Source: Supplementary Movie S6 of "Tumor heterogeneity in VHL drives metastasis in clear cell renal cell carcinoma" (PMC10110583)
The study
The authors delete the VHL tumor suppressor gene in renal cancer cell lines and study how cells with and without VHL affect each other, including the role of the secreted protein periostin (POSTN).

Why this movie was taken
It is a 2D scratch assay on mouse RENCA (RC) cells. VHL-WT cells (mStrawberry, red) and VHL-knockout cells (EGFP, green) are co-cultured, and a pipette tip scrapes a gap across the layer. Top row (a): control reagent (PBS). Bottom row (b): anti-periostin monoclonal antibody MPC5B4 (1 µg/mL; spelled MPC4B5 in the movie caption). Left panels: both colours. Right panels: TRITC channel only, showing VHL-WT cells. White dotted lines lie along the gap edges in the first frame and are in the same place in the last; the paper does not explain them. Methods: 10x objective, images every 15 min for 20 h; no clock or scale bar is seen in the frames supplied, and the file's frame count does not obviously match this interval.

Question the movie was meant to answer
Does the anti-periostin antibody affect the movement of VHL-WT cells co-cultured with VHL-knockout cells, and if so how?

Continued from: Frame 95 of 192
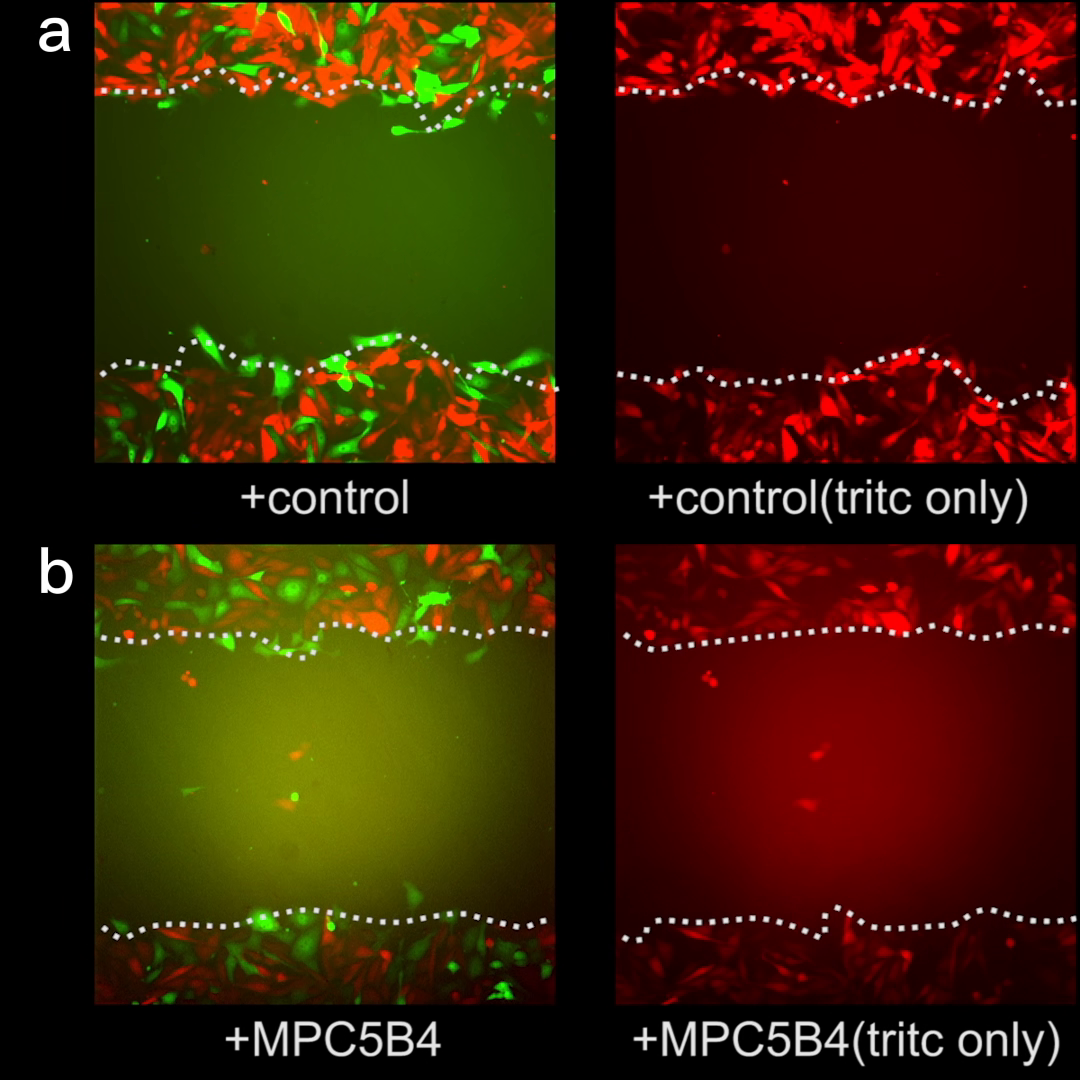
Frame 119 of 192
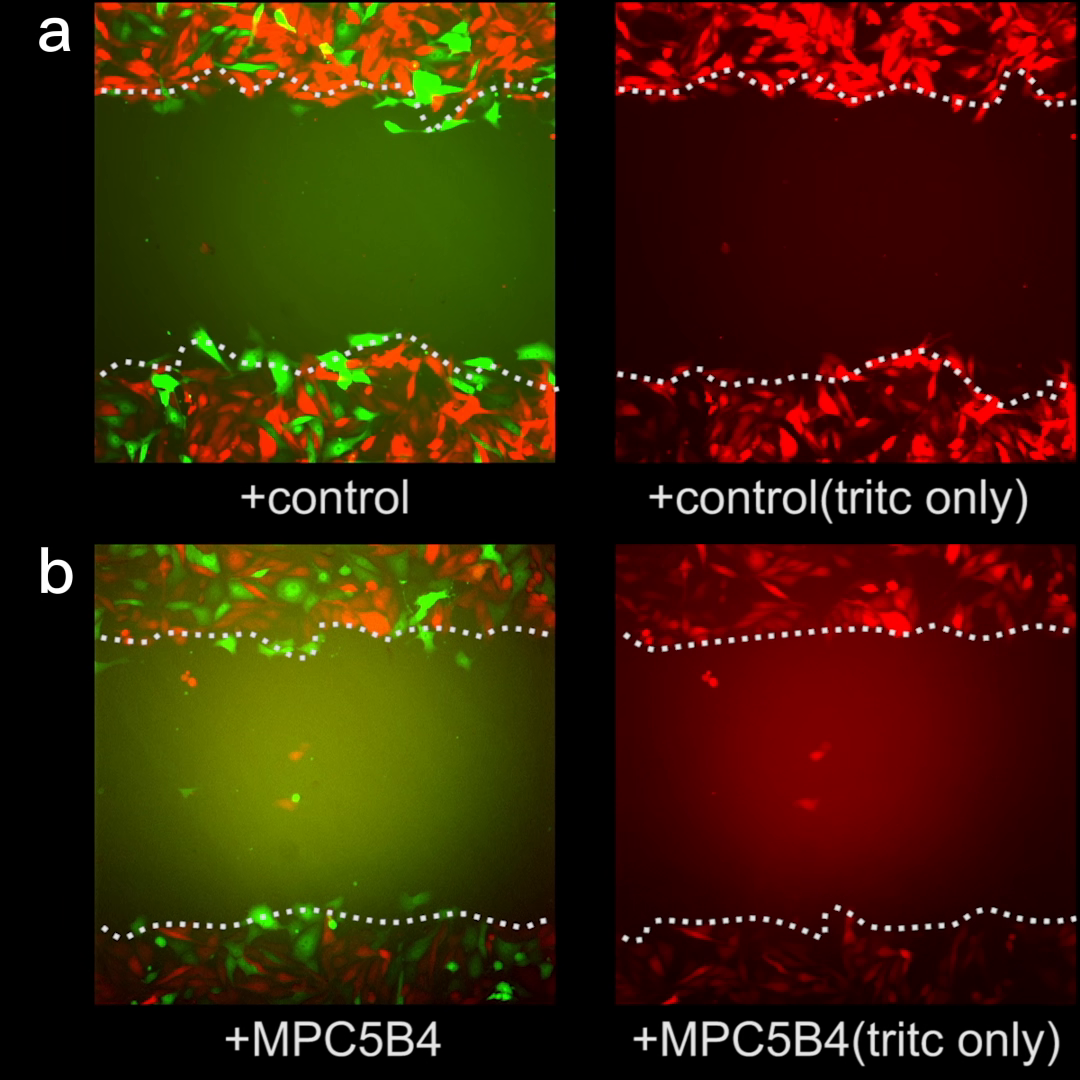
Control WT cells continue to enter the gap and now lie beyond about a quarter of both starting lines, in the middle of the upper margin, beside its knockout cluster, and along parts of the lower margin. WT fronts under MPC5B4 remain essentially at or behind theirs. The difference is widening in the direction expected if periostin supports WT movement, but the control gain is still only a fraction of a cell length in most places.

Control knockout cells still reach farthest. At the lower margin one cell sits farther into the gap, and the elongated pair behind the edge shortens and moves toward it, consistent with rear retraction after protrusion. Near that pair, a bright WT cell breaks into small specks, possibly dying; contact-related killing cannot be inferred from one event.

Under MPC5B4, a knockout cell beyond the upper margin moves a little farther out, whereas the one beyond the lower margin flattens along the edge without further advance. Knockout entry therefore continues, but unevenly. The two rounded WT cells, one behind each margin, each split into a pair, which supports division over death. WT cells here are probably cycling without moving forward.

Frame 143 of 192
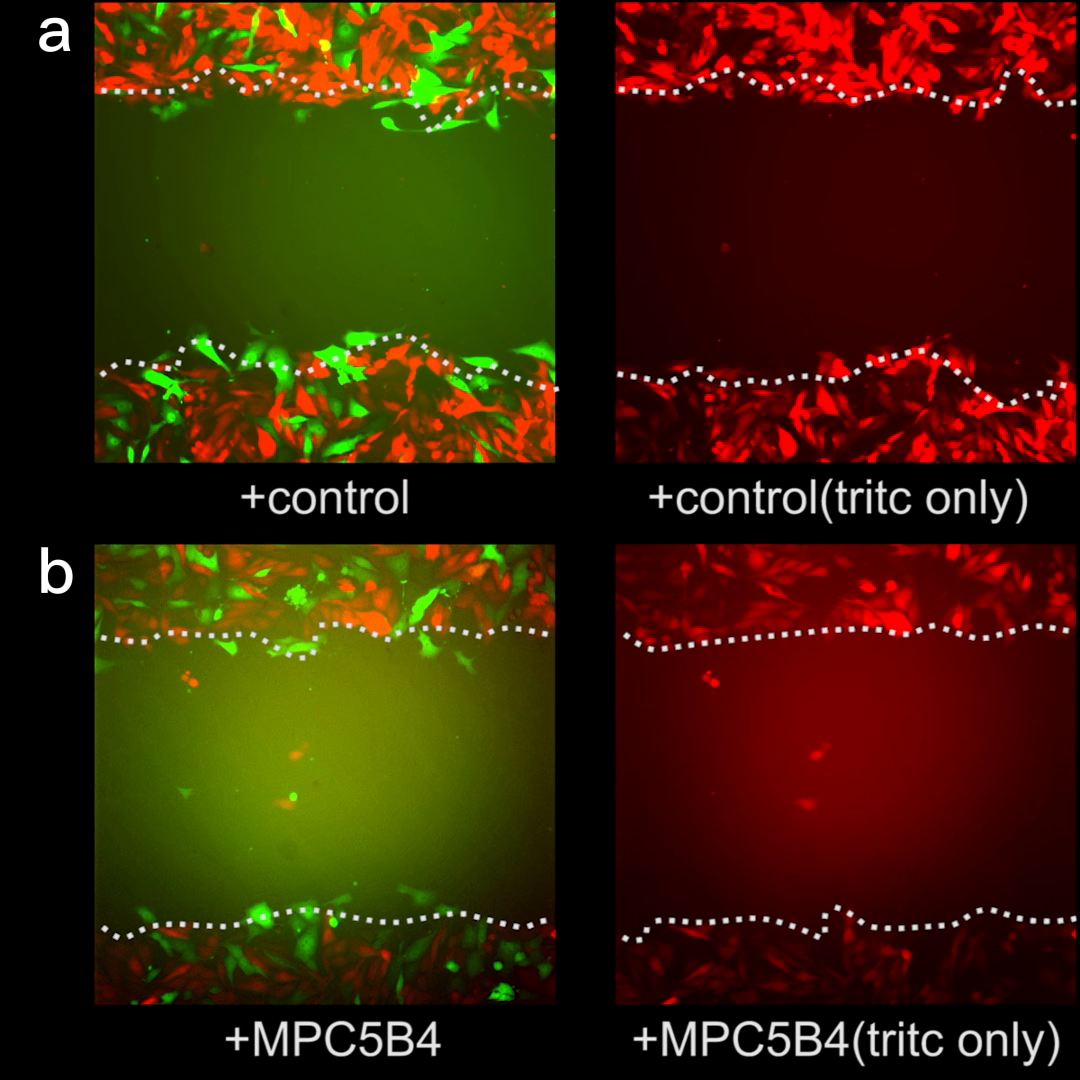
Control WT cells extend their entry at both margins. They now lie beyond roughly a third of each starting line, and a small WT group beside the lower knockout cluster protrudes clearly past its line. WT cells under antibody stay essentially at or behind theirs, so the difference continues to widen. This strengthens the case that periostin supports WT movement, although nearby knockout cells could also help by contact.

Knockout cells keep exploring the gap in both conditions, but more by reshaping than by sustained crawling. In the control, the foremost upper cell draws out a thin process with a swollen end along the margin. Under MPC5B4, knockout cells stretch a little farther beyond the lower margin, and one beyond the upper margin becomes more elongated. The antibody therefore still leaves protrusion intact.

Within the upper antibody-treated layer, a broad, flat knockout cell first condenses slightly and then, within one image interval of about 15 min, becomes a bright cluster of blebs that does not respread. Such abrupt blebbing suggests apoptosis rather than smooth mitotic rounding. The control is not free of loss: the WT fragments behind its lower margin become a row of round beads, also suggesting death. Neither event can be attributed to treatment.

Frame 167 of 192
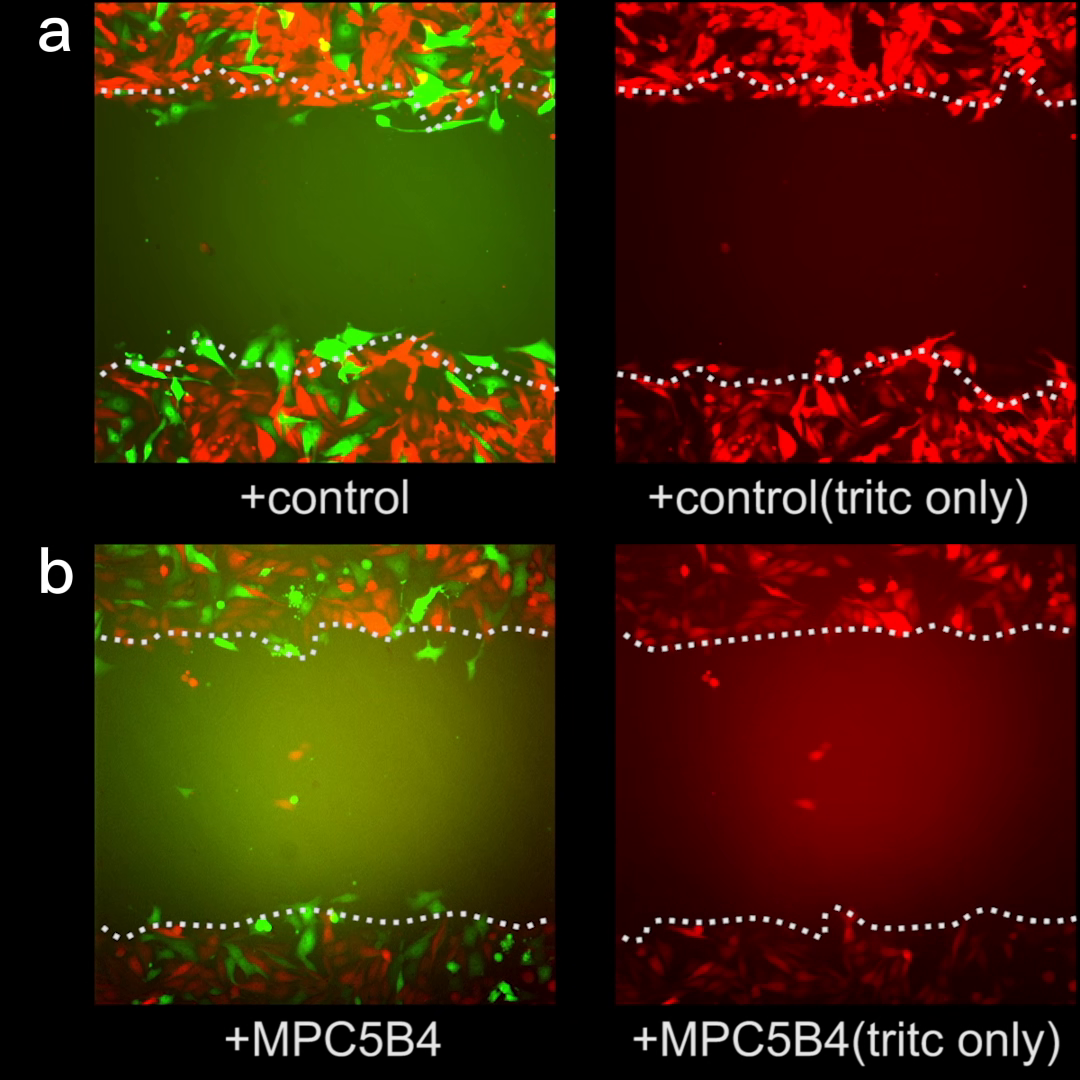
Control WT cells keep advancing at both margins: they now lie beyond nearly half of each starting line, and the WT group beside the lower knockout cluster stands farther past its line while neighbouring knockout cells also press outward. WT cells under MPC5B4 stay at or behind their lines apart from faint, thin tips. This strengthens the reading that periostin supports WT movement, but the gain is still about a cell length at most, and contact with moving knockout neighbours could contribute.

Under antibody, a knockout cell beyond the upper margin separates from the edge and spreads into a broad, multipointed shape, and its neighbour stretches farther into the gap. Spreading and entry therefore persist without clear coordinated advance.

Knockout loss is increasing in that culture. The blebbed knockout cell breaks into smaller bodies without respreading, favouring apoptosis, and a second one on the upper margin becomes similarly speckled. On the lower margin, a large, bright, spread knockout cell abruptly contracts into a lobed lump and draws back from the gap, and two knockout cells behind that margin break into speckles. The knockout front there shrinks as a result. Phototoxicity, crowding or treatment could be responsible; this movie cannot separate these causes, and poorer culture health could also slow WT cells.

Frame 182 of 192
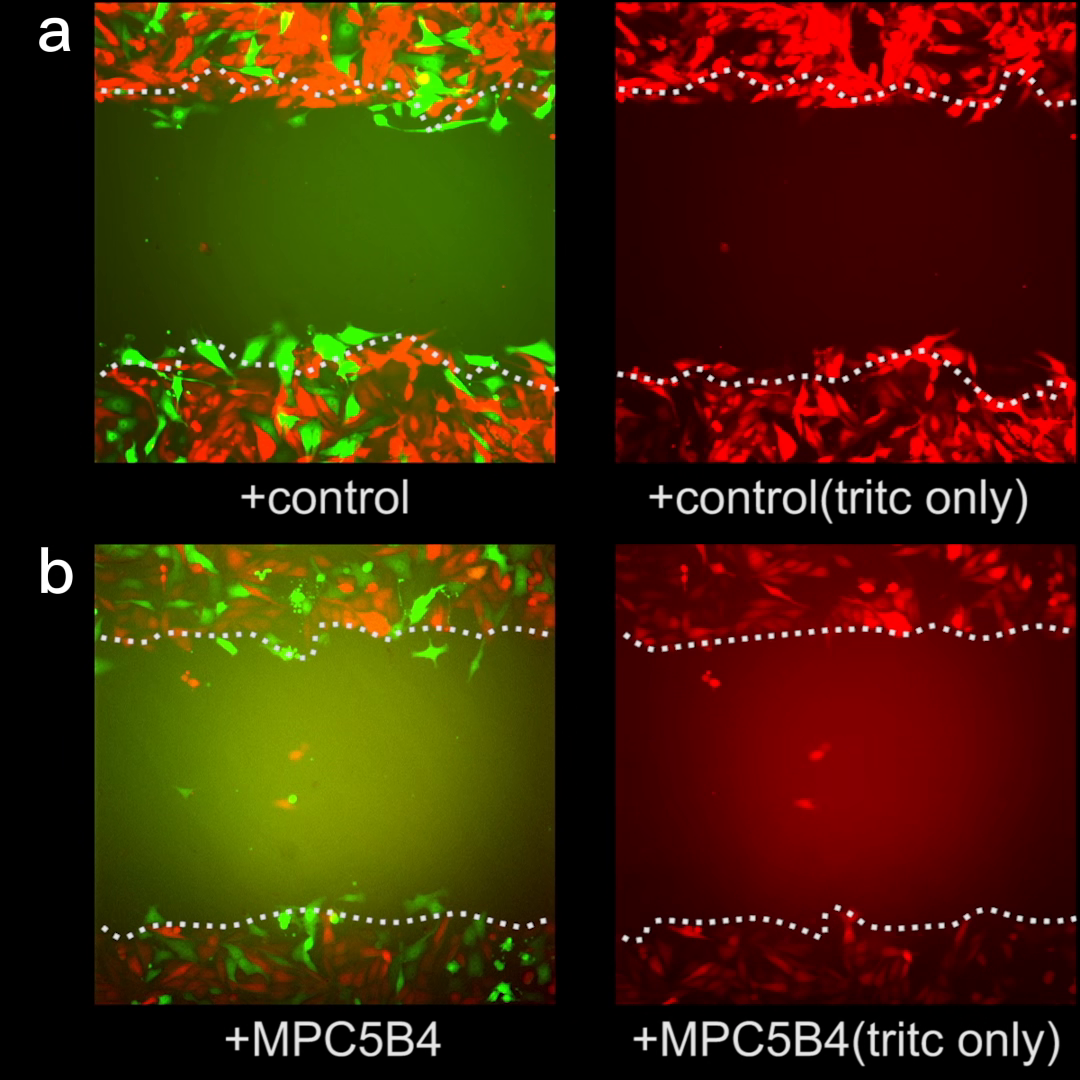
Control WT cells make a further modest advance and now lie beyond more than half of each starting line, with new tips reaching into the gap at the upper margin. Knockout cells beside them also press a little further past the lower line. The WT group next to the lower knockout cluster meanwhile becomes dim and patchy, so not every cell that entered looks healthy. WT fronts under MPC5B4 remain at or behind their lines except for a few faint tips. The difference therefore grows slightly, which still fits periostin supporting WT movement.

Under antibody, the knockout cell separated from the upper edge stays put as its points sharpen, and its neighbour stretches into a thinner spindle. Both remain adherent, but spreading is not becoming sustained crawling.

The fragmented knockout cell behind that margin does not recover, which supports apoptosis, and a nearby small knockout cell now also looks broken up. At the lower margin the lobed knockout cell stays rounded without respreading, so it is probably dying too. A WT cell in the upper layer takes a different course: it rounds smoothly and splits into two equal bodies, probably by division. Knockout loss therefore remains a possible confounder, whereas at least some WT cells under antibody still cycle.

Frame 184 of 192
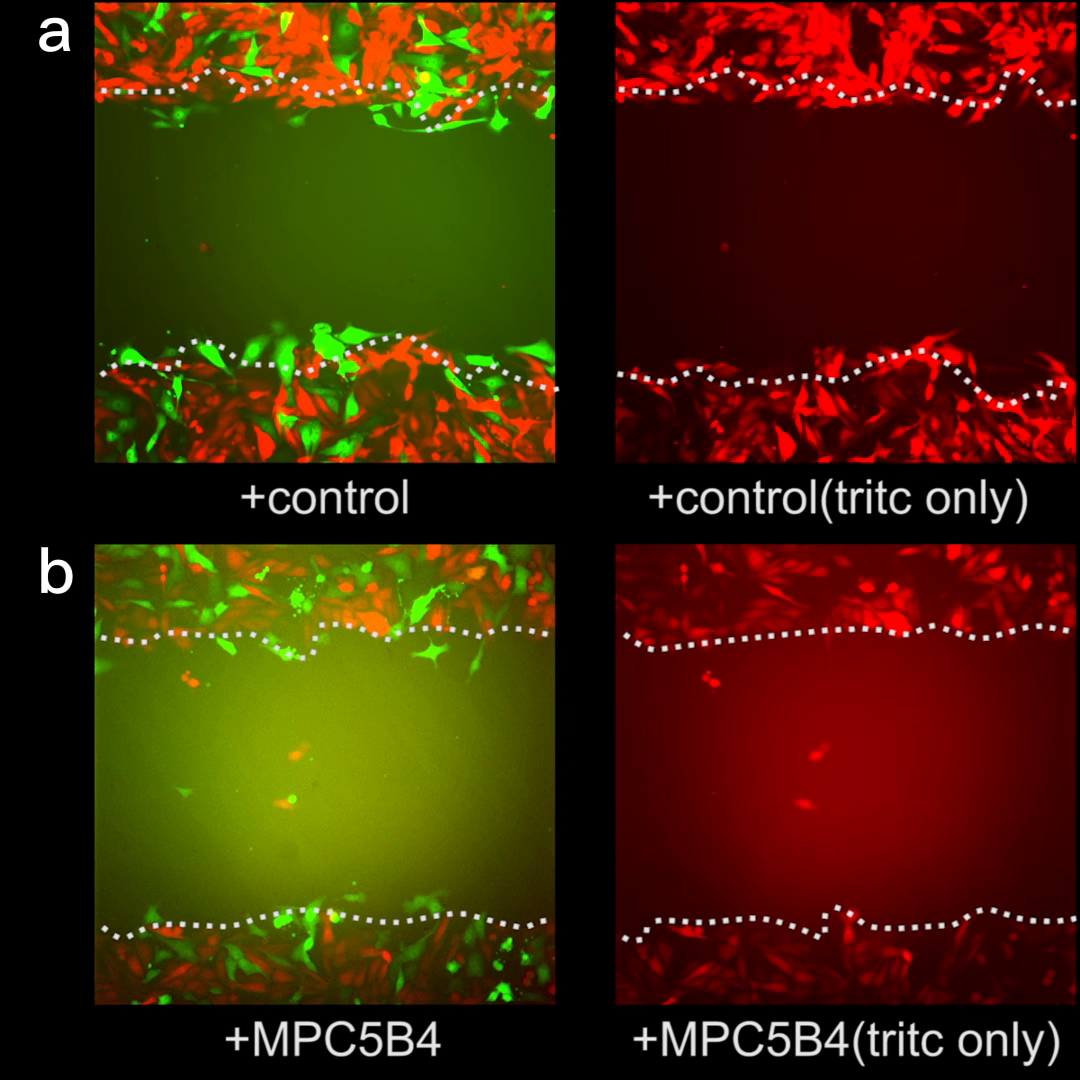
A single knockout cell on the control's lower margin makes the clearest move. Beside the WT group that had edged forward, it pushes a rounded lobe with a bright, ring-like rim into the gap, where it previously had a broader, lower outline. The curled rim suggests an actin-driven membrane ruffle folding back, although a large bleb or partial rounding before division or detachment could look similar. Its neighbours barely shift, so this is one cell exploring space, not the sheet advancing, and a ruffle that fails to attach would give no lasting gain.

WT cells do not measurably advance in either condition: control WT cells keep their small gain, and those under MPC5B4 stay at or behind their lines. The interval therefore adds nothing to the case for periostin. Under antibody, knockout cells beyond the upper margin remain spread and in place, while the fragmented cell behind it still does not recover, consistent with the earlier reading of probable apoptosis.

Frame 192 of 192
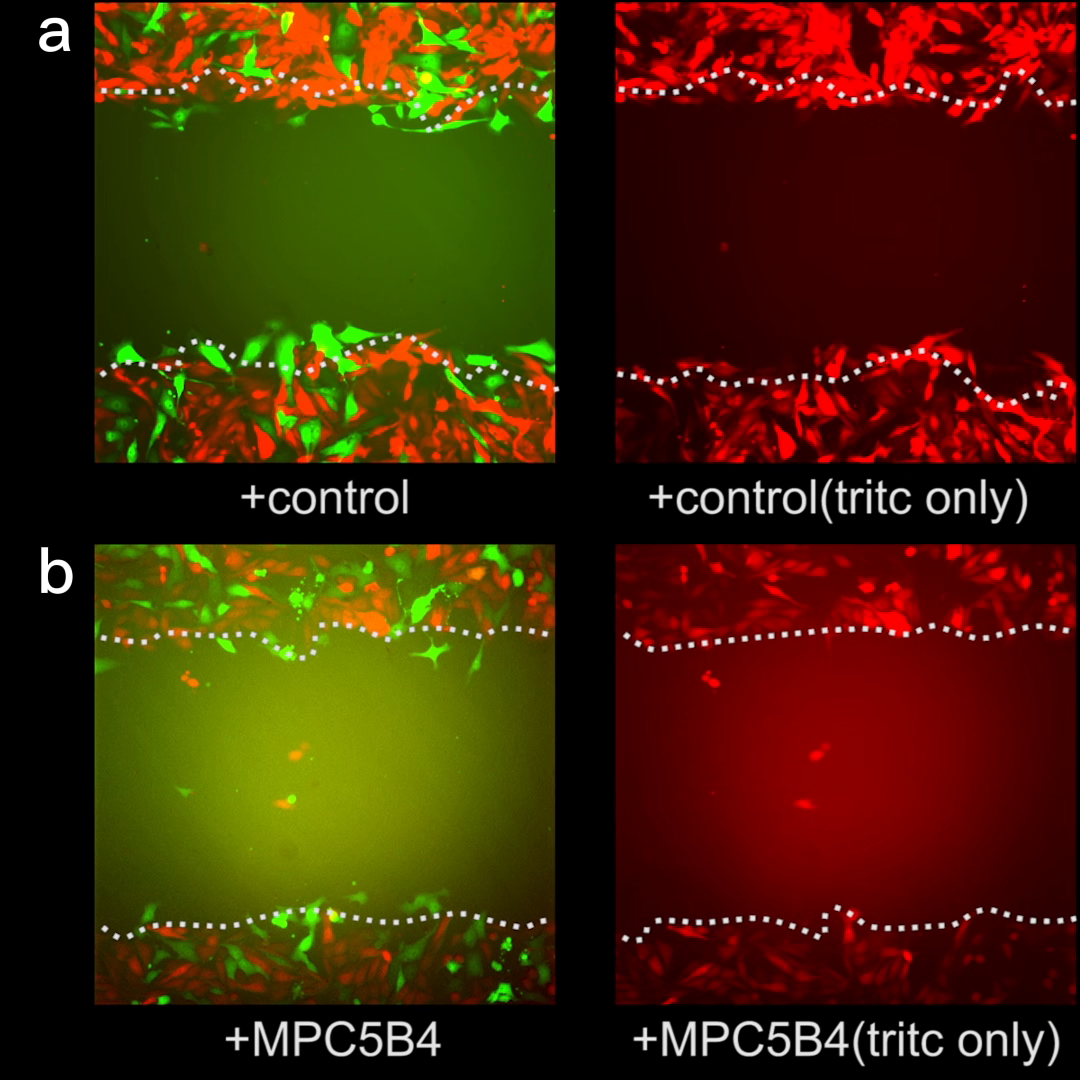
The foremost knockout cell on the control's lower margin turns its protrusion into lasting ground. The lobe with its ring-like rim first reaches farther into the gap, then the rim folds away as the cell body fills the space behind it, leaving an elongated cell whose front retains more than half of the lobe's greatest reach. This sequence favours a ruffling leading edge that partly anchored, over a bleb, division or detachment, and shows how protrusion followed by body movement produces a step of crawling.

Under MPC5B4, one knockout cell deep behind the upper margin condenses into a bright, smooth oval, either entering mitosis or dying, and a WT cell behind the lower margin splits into two probable daughters. Knockout cells beyond the upper margin stay spread without advancing, and the fragmented cell does not recover.

The movie ends with both gaps largely open. Control WT cells lie beyond rather more than half of each starting line, by about a cell length at most. WT cells under antibody lie beyond less than a tenth, as thin tips. This agrees with periostin promoting WT movement, but there is one field per condition, PBS rather than an isotype antibody as control, and knockout loss under treatment. Knockout cells still enter under antibody, but cover only about half the area they cover in the control, so their entry may be partly reduced too.

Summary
VHL-WT (mStrawberry) and VHL-knockout (EGFP) RENCA cells share a layer whose scratched edges free cells to spread, polarise and crawl. Knockout cells probably supply much of the periostin, which in other systems acts through αv integrin (PMC5146274) and supports FAK and Akt activity and migration (PMC5955165); none of this is visible here. The file holds 81 distinct images, matching one every 15 min for 20 h, so 24 frames span about 2.5 h.

At frame 1 both gaps are open. To about frame 46 (4.5 h), edge cells mostly change shape, with knockout protrusions appearing first. Control WT cells first pass the upper line between frames 46 and 71 and the lower line by frame 95 (about 10 h), then advance fairly steadily. They lie beyond about a quarter of each line at frame 119, nearly half at 167 and just over half at 192, by about one cell length at most. WT fronts under MPC5B4 stay at or behind their lines apart from thin tips, although WT cells there repeatedly round and split in two. Knockout cells enter in both conditions. Under antibody their entry levels off, and from about frame 133 several bleb or fragment. Both gaps remain largely open.

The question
Yes in this field, but cause is not proven. Control WT cells advance past their starting fronts, whereas WT cells with MPC5B4 make almost no net advance: at the end they lie beyond just over half of each control line but less than a tenth of either treated line. Comparing frame 1 with frames 167 and 192 in the WT-only panels shows this best; frame 71 gives the first hint and frame 95 a modest difference. Knockout cells still enter the treated gap, so motility is not abolished, but they end covering only about half the control area, so the effect may not be specific to WT cells. There is one field per condition and PBS rather than isotype antibody as control. Knockout death and dimmer WT cells against stronger haze also weaken the comparison. The companion movies point the same way: WT cells alone stay near their line (Movie S1), WT cells mixed with knockout cells advance (S1, S5), and WT cells mixed with VHL/POSTN-knockout cells do not (S5), although very few knockout partners are visible in that last field. The movie cannot show that periostin neutralisation is the cause.

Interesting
First, WT cells under MPC5B4 divide without advancing. At least eight round smoothly and then split into two (five behind the upper margin, three behind the lower, frames 28–192), so the stalled front is not explained by a general arrest of cycling. Control WT signal still becomes fuller and brighter, while treated signal does not, and crowding, reporter accumulation, saturation or imaging could explain that. Confidence is moderate to high for division, low for any difference in rate. Count EdU-positive WT cells in both conditions, and repeat the scratch with division blocked.

Second, some control WT gains occur beside advancing knockout cells (frames 71–167), while others arise away from them. Knockout cells might guide WT cells through contact or local matrix, although chance mixing could produce this. Confidence is low. Track WT speed against distance to knockout neighbours, and compare POSTN-deficient knockout cells, at matched density, with and without added periostin.

Third, several knockout cells bleb, fragment or contract under MPC5B4 from about frame 133, including one at each gap edge, and the lower knockout front shrinks. Knockout cells may depend on periostin for survival, but phototoxicity or poorer culture health is possible, and control WT cells also fragment behind the lower margin (frames 107–143). Confidence is moderate for death of some cells, low for an antibody effect. Use caspase and membrane-integrity reporters with isotype and unilluminated controls, plus periostin rescue.

